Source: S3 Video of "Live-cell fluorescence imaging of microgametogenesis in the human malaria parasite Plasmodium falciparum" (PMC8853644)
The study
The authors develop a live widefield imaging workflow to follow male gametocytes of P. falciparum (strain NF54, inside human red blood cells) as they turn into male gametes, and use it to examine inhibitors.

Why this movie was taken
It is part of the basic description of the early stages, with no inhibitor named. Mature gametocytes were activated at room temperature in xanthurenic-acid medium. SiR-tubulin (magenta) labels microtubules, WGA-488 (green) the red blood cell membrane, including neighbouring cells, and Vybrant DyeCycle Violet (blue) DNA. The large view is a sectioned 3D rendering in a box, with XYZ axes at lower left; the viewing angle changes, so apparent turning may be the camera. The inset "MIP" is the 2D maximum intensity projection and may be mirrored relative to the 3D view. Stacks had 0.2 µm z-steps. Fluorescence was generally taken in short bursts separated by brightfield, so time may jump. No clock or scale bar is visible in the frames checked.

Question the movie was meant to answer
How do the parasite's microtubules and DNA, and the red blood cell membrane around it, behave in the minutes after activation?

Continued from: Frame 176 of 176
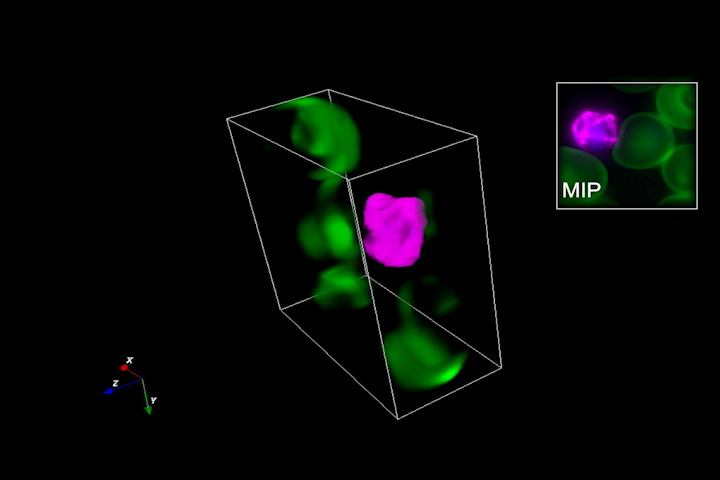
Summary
A male gametocyte remodels its cell body, leaves its red cell and builds flagellar axonemes, which, from other work, must be coordinated with three genome replications. No clock is visible, so I use frame numbers. At frame 1, an elongated, WGA-bounded host cell held a short SiR-tubulin bar across the DNA, probably an early spindle. By frame 16 the bar was about twice as bright but hardly longer. The host cell rounded from frame 1 to frame 34, its long-to-short ratio falling from about 1.8 to under 1.2. Frames 56–78 re-viewed one volume from new angles. Between frames 110 and 117 the bar sprouted spurs at its ends, lengthened, and left with the parasite through a probably local opening, leaving a dented WGA shell. The shell regained a smooth, closed outline by frame 138, while the bar's shell-side end grew a fan of strands. By frame 158, microtubule bundles formed a cage around the DNA, probably coiled axonemes, which brightened and broadened once more by frame 165. No free flagellum appeared.

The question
The movie answers partly. For microtubules, it shows clearly that polymer signal increases (1–16), that the bar lengthens by roughly 40% before egress (1–114), persists through it (117) and becomes a multi-bundle cage (140–158). The changes come between bursts; within a burst the array is nearly fixed. Spindle and axonemes are separated only by shape: a rod, then strands from its ends. In another recording of this study the same stages are labelled spindle, axoneme nucleation from basal bodies, and axoneme elongation. For the host membrane, it clearly shows rounding (1–34), abandonment as one piece (117), recovery of a closed outline (120–138) and a later dent facing the parasite (141–176); the opening itself was not caught. For DNA, it shows only that signal stays with the microtubules and leaves with the parasite. Replication cannot be judged because tubulin obscures the dye. Rates in minutes cannot be given.

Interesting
First, the emptied red cell recovers a smooth, closed outline (117–138), as it also does in another cell of this study. Its membrane may recoil or reseal around a small pore. It is later dented, and WGA is weaker, on the side facing the parasite. I am confident of the shape changes, but not of resealing. Adding fluorescent dextran before or after egress would test whether the shell is open.

Second, spurs appear at the bar's ends just before egress (111–114), but the visible cage only after it (140–158). Confinement is not what holds the cage back, because in another recording a similar array forms inside an unbroken host membrane. Egress and axoneme growth therefore seem to run on separable timers. In lattice light-sheet work, about half of wild-type parasites that exflagellated assembled axonemes before partial egress (PMC9338275). I am fairly sure of the order here, unsure how the two are linked. Delaying egress and timing axoneme growth in many cells, with basal-body markers, would test it.

Third, one bar end lies on the host membrane just before exit (114) and leads the parasite out (117). The spindle pole might mark the exit site, or the bar may simply fit the round cell only end to wall. WGA shows no local loss there beforehand, so my confidence is low. Fast imaging of many cells, with and without microtubule inhibitors, would test it.

